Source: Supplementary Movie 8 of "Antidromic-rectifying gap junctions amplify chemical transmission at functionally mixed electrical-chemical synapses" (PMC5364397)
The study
The authors record from AVA premotor interneurons and the A-type motor neurons they contact in Caenorhabditis elegans, disrupt either the chemical synapses or the gap junctions between them, and test what each does for transmission and for the worm's response to touch.

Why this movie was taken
It belongs to a set of touch tests comparing wild type, mutants, knockdowns and add-back strains. lgc-46 encodes a Cys-loop ligand-gated ion channel subunit. This worm carries the deletion allele lgc-46(ok2900) plus a transgene of wild-type lgc-46, in this assay under its own promoter. In the assay, L4-stage worms are touched on the head with a platinum wire and dorsoventral tail swings are counted under a stereomicroscope. Single greyscale transmitted-light view, 640 by 480 pixels; no fluorescence is shown. No clock or scale bar is printed; frame interval is not stated, and many frames are duplicates.

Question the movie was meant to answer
How does a worm of this genotype move before and after a touch to the head?

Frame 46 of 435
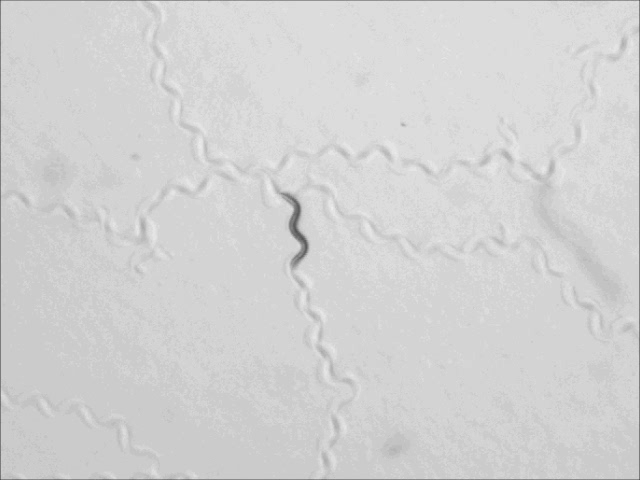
This animal is a crawling C. elegans, whose motor circuit throws its body into alternating dorsal and ventral bends. From other work, B-type motor neurons excite body-wall muscle for forward crawling and A-type motor neurons do so for backing. Touch to the front of the body activates mechanosensory neurons that recruit the AVA premotor interneurons. AVA drives the A-type neurons through both chemical synapses and gap junctions (PMC5780044), and the worm reverses. Loss of the channel subunit LGC-46 might alter signalling in this pathway; here the ok2900 deletion is covered by wild-type lgc-46 under its own promoter, so the test is whether the add-back animal shows a vigorous escape, read as tail swings after touch.

For now the worm holds a smooth S-shaped posture of roughly one and a half waves, the pattern of coordinated locomotion, with no coil or kink to suggest gross motor failure. That alone says little about rescue, because lgc-46 null worms are reported to crawl normally when left alone (PMC5102579). The regular sinusoidal grooves running from it across the agar show that worms have propagated repeated bends here, though some grooves may come from other animals. One still frame cannot give crawling direction or securely identify the head. No touching wire is in view, so this is the pre-touch state.

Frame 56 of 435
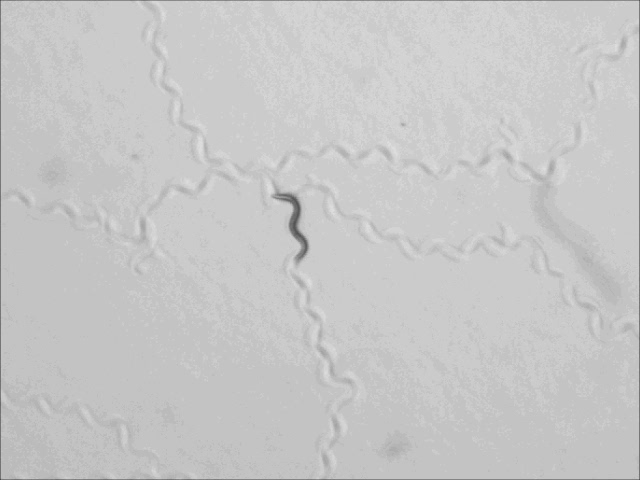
The worm is crawling slowly, probably forward. The end nearest the junction of the grooves has advanced by roughly a tenth of a body length and swung into a sharper bend. The opposite end has drawn up by a similar amount, leaving empty groove behind it. The midbody bends stay almost fixed on the agar while the body slides through them, so the bending wave is travelling backward along the animal about as fast as it advances, with little slip.

The leading end is probably the head, because it makes the new bend. If so, head motor neurons are probably setting each bend and B-type motor neurons, partly through local stretch feedback known from other work, are passing it tailward. A slow spontaneous reversal is not excluded. No wire is in view, so this is still baseline movement and does not yet test AVA-driven escape.

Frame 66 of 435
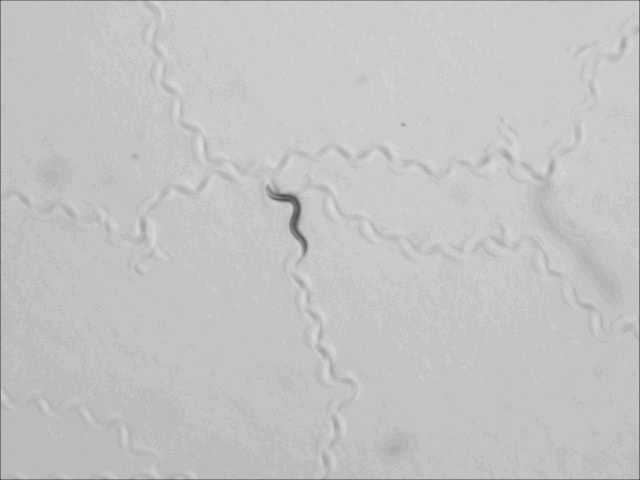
The worm is still crawling slowly in the same direction, and its leading end has now begun the next bend in the opposite sense. That end has advanced by about another tenth of a body length and curls back toward the groove junction. The bends behind it stay nearly fixed on the agar, while the trailing end slides out of its last curve by a similar distance. Bends are therefore still starting at the front and travelling backward along the body with little slip.

This alternation fits dorsal and ventral muscles taking turns to contract, probably with B-type motor neurons carrying the pattern tailward. The trailing end tapers to a point, and the leading end again starts the bend, strengthening the head-first reading. However, a groove already lay in the leading end's path, so the agar may be helping guide this bend, and backing along an old track remains possible. No wire is in view, so this is still pre-touch behaviour.

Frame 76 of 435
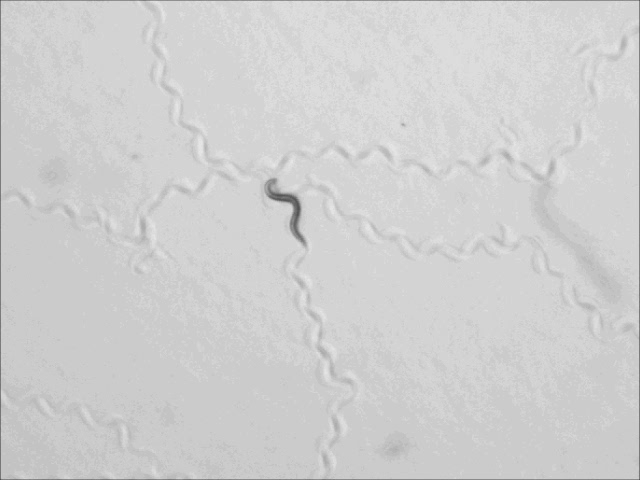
The worm is deepening the bend it had just begun at its leading end, which now forms a tight hook with the tip turned back toward the groove junction. The rest of the body still follows its own path: the midbody bends stay nearly in place on the agar, and the tapered trailing end slides forward by about a tenth of a body length. Crawling therefore continues in the same direction, with no reversal.

The hook is sharper than any bend behind it, by about a quarter in peak curvature, which fits a head swing. From other work, head and neck muscles are controlled by their own motor neurons, including SMD and RMD, and can bend more deeply than the body wave. One side is probably contracting strongly while the other relaxes, either to steer or as an exaggerated normal swing. This further favours head-first crawling. No wire is in view, so the hook appears spontaneous and does not test the AVA escape pathway.

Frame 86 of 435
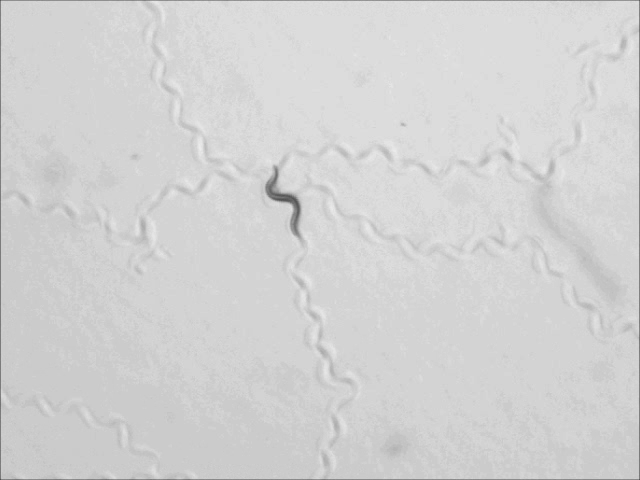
The worm has opened out of its head hook and kept crawling the same way. Its leading end has extended by roughly a seventh of a body length toward the groove junction, and its tip is just starting to curve the opposite way. The apex of the old hook has hardly moved on the agar but now lies about a quarter of the way back along the body, while the trailing end has drawn up by about a tenth of a body length. The deep swing has therefore become an ordinary body bend, so it looks more like part of the crawling rhythm than a stalled or isolated head curl.

Underneath, the neck muscle contraction is probably being handed to body-wall muscle behind it while the opposing head muscles begin to shorten. The tapered trailing tip and the start of every bend at the front support head-first crawling. No wire is in view, so this remains baseline.

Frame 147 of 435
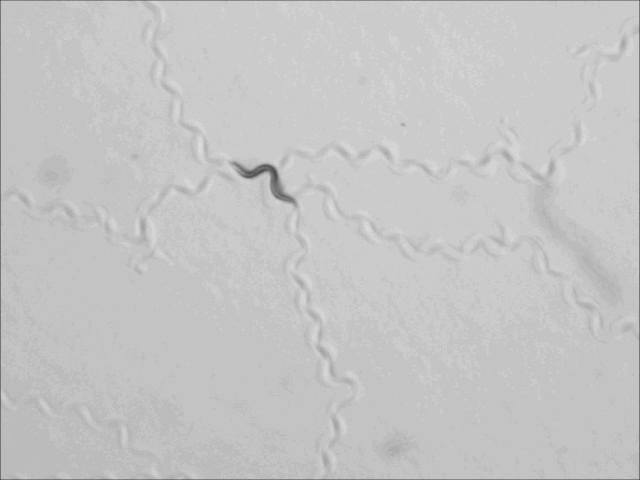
The worm has carried its forward rhythm through roughly a full cycle, moving about half a body length without a visible pause or reversal. Its head swung onto the groove at the junction in another deep curl, then bent the opposite way. Each bend stayed nearly fixed on the agar as the body slid through, so the former head hook now lies near the tail, with two newer bends of opposite sense in front. The tail drew up by a similar distance along the same path, showing little slip.

Dorsal and ventral muscles are probably still alternating under head and B-type motor neurons, with AVA and A-type drive too weak to reverse the animal. The old groove may be guiding the head.

A dark, straight-edged object, probably the touching wire, briefly entered at the edge of view, far from the worm, and left again. No contact was visible, so this remains pre-touch crawling.

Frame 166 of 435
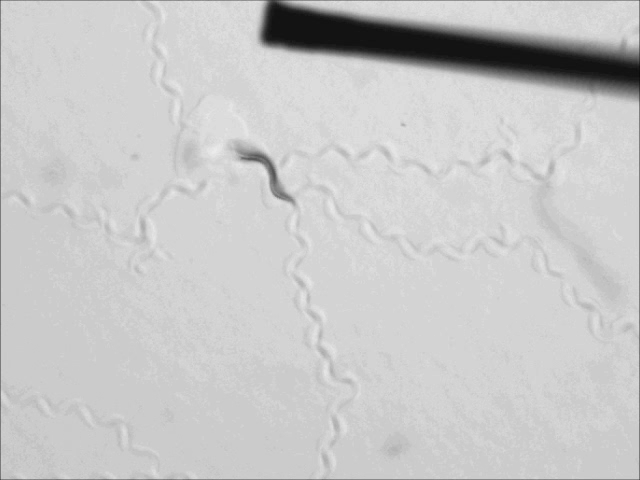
The worm has almost certainly just received its head touch. It first crept slightly farther forward while the wire lay about half a body length to one side, with no mark yet on the agar. The wire then withdrew, leaving a fresh rounded dent that takes in the place where the head had been and extends beyond it on the wire's side. Contact itself is not caught. The head now lies back from its furthest point and is blurred, either by rapid recoil or because it lies out of focus at the dent. The anterior bends have been shifted sideways off their track by up to about a fifth of a body length and flattened, with the body's sharpest bend only about half as tight as before. The tail has hardly moved, so no full tail swing has yet followed.

Some of this displacement is probably the wire's push. If the animal is also responding, nose and anterior touch neurons, such as ASH, ALM and AVM, would be exciting AVA while forward drive through AVB is suppressed. Backing by A-type motor neurons should then send bends from tail to head, which remains to be seen.

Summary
*C. elegans* crawls by alternately contracting dorsal and ventral muscle. From other work, B-type motor neurons drive forward crawling, while head touch recruits AVA and the A-type neurons to drive backing. This add-back worm crawled forward from frame 46 to 155, at about a tenth of a body length or slightly less per ten frames, with bends starting at the head, staying nearly fixed on the agar and passing tailward. A head hook at frame 76 eased into an ordinary body bend by frame 86; the next head bend (frames 106-116) was deeper and stayed the sharpest bend as it passed to midbody. The wire lay beside the head in frames 156-165. By frame 166 it had withdrawn, leaving a fresh dent, and the anterior body was displaced and flattened. By frame 176 the tail was backing, and until about frame 296 bends ran from tail to head more than twice as fast as the forward wave had run. The worm retreated about 1.8 body lengths with roughly seven alternating tail swings. It then made an omega turn: the head curled back on the body (frames 296-316), slid along it and opened out by about frame 346. It crawled away forward to the end, about twice as fast as before touch and within about 25 degrees of the direction in which it had backed.

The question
Before touch, this worm moves forward with coordinated, low-slip bends and no reversal. After touch it performs the whole escape: a long, fast reversal, repeated tail swings, an omega turn and faster forward crawling away from the wire. The companion movies place this on the wild-type side. The wild-type worm backed about 1.4 body lengths with about six tail swings, and the *ok2949* add-back about 1.7 with about eight; both then made an omega turn. The *ok2900* and *ok2949* mutants each backed only about 0.6 body length with two or three swings and resumed forward crawling without an omega turn. This fits rescue of the escape by wild-type *lgc-46*. It is one worm per genotype, touch strength was not measured, and images refresh only every ten frames, so swing counts are approximate and the movie alone cannot prove rescue.

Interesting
First, in the five movies compared, only the worms with long reversals made an omega turn. In other work long touch-evoked reversals usually end in omega turns (PMC3614513), so LGC-46 may set how long backing lasts, with the turn following from that. I am confident of the pattern in these animals, less so of the cause; driving AVA for set durations in mutants would show whether a forced long reversal restores the turn.

Second, LGC-46 has been described as a presynaptic anion channel in cholinergic motor neurons that limits acetylcholine release, and its loss prolongs evoked release while ordinary locomotion stays normal (PMC5102579). Simple excess release would not obviously shorten backing as in the mutant movies. It may also act on A-type neurons receiving AVA input, or excess release may disturb their rhythm. My confidence is low; add-back in A-type neurons alone, with recordings from them during AVA stimulation, would help.

Third, the anterior bends flattened at the touch (frame 166) and stayed shallow to about frame 186, while the tail had already begun new bends by frame 176. Head touch normally suppresses head movements, and tyramine acting through LGC-55 relaxes the neck (PMC3614513), so this may be active relaxation as A-type neurons take over from behind. The wire's push is at least as likely for the first flattened image. Touch-neuron activation by light in wild type and *lgc-55* mutants, without a wire, would separate them.

